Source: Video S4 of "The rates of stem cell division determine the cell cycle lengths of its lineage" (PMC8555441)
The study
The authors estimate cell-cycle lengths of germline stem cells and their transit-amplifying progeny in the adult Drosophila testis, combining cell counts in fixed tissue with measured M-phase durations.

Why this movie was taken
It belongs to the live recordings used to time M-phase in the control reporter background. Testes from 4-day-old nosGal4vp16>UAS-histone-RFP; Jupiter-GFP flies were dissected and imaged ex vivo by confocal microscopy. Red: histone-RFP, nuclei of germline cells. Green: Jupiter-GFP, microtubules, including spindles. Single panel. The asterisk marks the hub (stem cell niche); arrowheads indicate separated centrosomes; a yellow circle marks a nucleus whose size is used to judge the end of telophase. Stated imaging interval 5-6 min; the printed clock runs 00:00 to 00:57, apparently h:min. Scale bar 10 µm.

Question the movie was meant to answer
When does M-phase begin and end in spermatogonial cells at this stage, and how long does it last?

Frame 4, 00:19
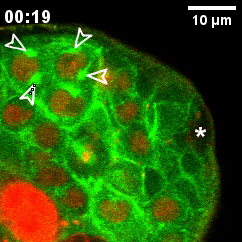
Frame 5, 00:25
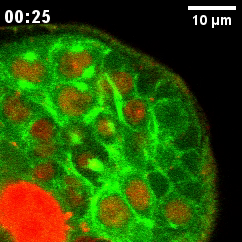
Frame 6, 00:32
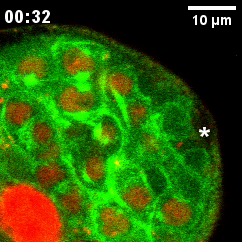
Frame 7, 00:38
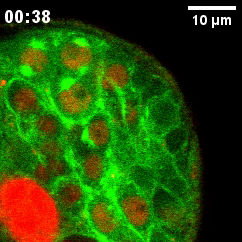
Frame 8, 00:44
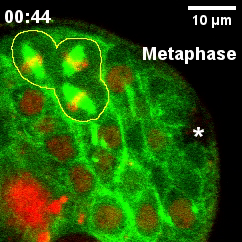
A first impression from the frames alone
One spindle pole of each cell faces a common central point, so the metaphase spindles form a rosette. Frames: from 00:19 to 00:38 the lower aster of the first cell and the notch aster of the second sit close together across their shared boundary, nearly touching at 00:32. At 00:44 the three spindles have different axes, as Note 7 said, but one pole of each points toward the shared junction. By eye the inner poles lie about 3-6 µm apart and the outer poles about 11 µm or more. The notes missed this shared geometry. Known: the fusome runs through ring canals and anchors one spindle pole per cell in dividing fly germline cysts. Inference: a central fusome may hold one pole of each cell from prophase, so that shared structure would set orientation as well as timing.

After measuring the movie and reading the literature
Dividing sperm precursors aim spindles at cyst centre
In one cyst of connected fly sperm-precursor cells, the three visible division spindles each point one end roughly towards the middle of the cyst at metaphase, which fits, but does not prove, the already published tethering of one spindle pole to the organelle that links the cells.

What cannot be tested comes first: the movie has no fusome or ring-canal marker, shows three of four cells in one section, and has no mutant control. Tethering is therefore inferred.

Germ cells in a fly testis cyst stay joined by bridges threaded by the fusome and divide together. The first reader saw one pole of each visible spindle facing the middle of this 4-cell cyst and suggested that a central fusome holds one pole per cell from prophase.

At metaphase the picture is there. In 3 of 3 visible spindles the axis lies within 45° of the centre direction (38°, 12°, 19°); inner poles are 2.6-4.8 µm apart, outer poles 12-20 µm. With three spindles this is p = 0.05-0.07, so "rosette" is a loose description.

The earlier frames need correcting. From 00:19 to 00:38 only two of three cells have close, facing asters (2-4 µm). The upper-left cell's lower aster stays 9.8-13.3 µm from the upper-right cell's in 4 of 4 frames. It arrives only between 00:38 and 00:44, with a 53° axis change that a focus shift might exaggerate. By telophase only 1 of 3 axes is still radial. The three-way arrangement is thus seen in one frame.

One 8-cell cyst agrees: 5 of 5 visible metaphase spindles, mean 20° (p = 0.016), and 4 of 5 at anaphase (p = 0.020). Poles were automatic peaks paired by eye, not blind. My earlier hand-marked value was stronger and is dropped. Cell shape is only partly excluded: the upper-left spindle follows its own cell's long axis (12° off) better than the radius, while the other two follow the radius better.

The best-supported explanation is the known one. Work on Orbit/CLASP in male cysts reports that centrosomes begin unattached, that each pair turns to the fusome by prometaphase, and that one pole sits on it at metaphase (PMC3592921). A 3D study reports spindles of male 2- and 4-cell cysts following the fusome's branching (PMC9949678).

The source paper shows this cyst in Figures 2B and S2C, confirming the 4-cell stage, but uses spindles only to time M-phase.

Verdict: metaphase geometry seen in one cyst and echoed in another; holding from prophase not supported for one of three cells; mechanism untested; biology already published. A possible delay in pole capture rests on one cell.

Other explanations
1. Chance plus choosing the nearer pole in one section (about 15%). FOR: p = 0.05-0.07, n = 3; A 38° off; loss at telophase. AGAINST: one 8-cell cyst, p = 0.016, unblinded.
2. Cell shape or packing (about 20%). Partial test, using the authors' outline divided by nearest spindle: spindle versus cell long axis 12° (A), 51° (B), 30° (C); long axis versus radial 50, 40, 50°. FOR: A follows its own long axis better (12°) than the radius (38°), so A needs no tether. AGAINST: B and C follow the radius (12°, 20°) better than their long axis. The division of the outline is rough and cells are nearly round (elongation 1.17-1.46), so shape is not excluded.
3. Focus shift producing A's late swing (about 40% for that sub-claim). FOR: sparse sections, drift. AGAINST: both A asters are bright at frame 7 and the whole spindle is in plane at frame 8.
4. Mislabelled asters or somatic sheath signal: unlikely for the inner asters, which touch nuclei; likely for any bright spot below C, so C's outer aster was not used before frame 8.

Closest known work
Nearest: PMC3592921 (Orbit/CLASP in male cysts; opened; its figures not viewed). SAME: in Drosophila male spermatogonial cysts each centrosome pair orients towards the fusome at prophase-prometaphase, one centrosome is captured, and one of two poles lies at the fusome at metaphase; attachment is lost in 3 of 11 orbit mutant cysts. It also says both centrosomes are unattached at first, which suits a late-arriving pole. DIFFERS: fusome/Orbit labelled, described mainly in 2- and 8-cell cysts; here a live 4-cell cyst with no fusome label.
PMC9949678 (fusome topology; opened). SAME: spindles in all dividing male 2- and 4-cell cysts follow the maximally branched pattern, while 8-cell cysts also have in-line divisions. DIFFERS: labelled 3D images and topology, no pole tracking.
Search hits only, not opened: PMC8489027, PMC4388834 (stem cells).
Left as new: only the unconfirmed timing of one pole in one cell.

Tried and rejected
Rosette from prophase: rejected, A is apart in 4 of 4 frames. Frame 8 alone as significant: rejected, p = 0.05-0.07. Hand-marked 8-cell result (p = 0.004) and the pooled p = 0.001: dropped in favour of peak-based poles, p = 0.016. First attempt at automatic outlining of the 8-cell cyst failed. Persistence to telophase: only 1 of 3. 2-cell movie and Figure S3D as tests: not usable.

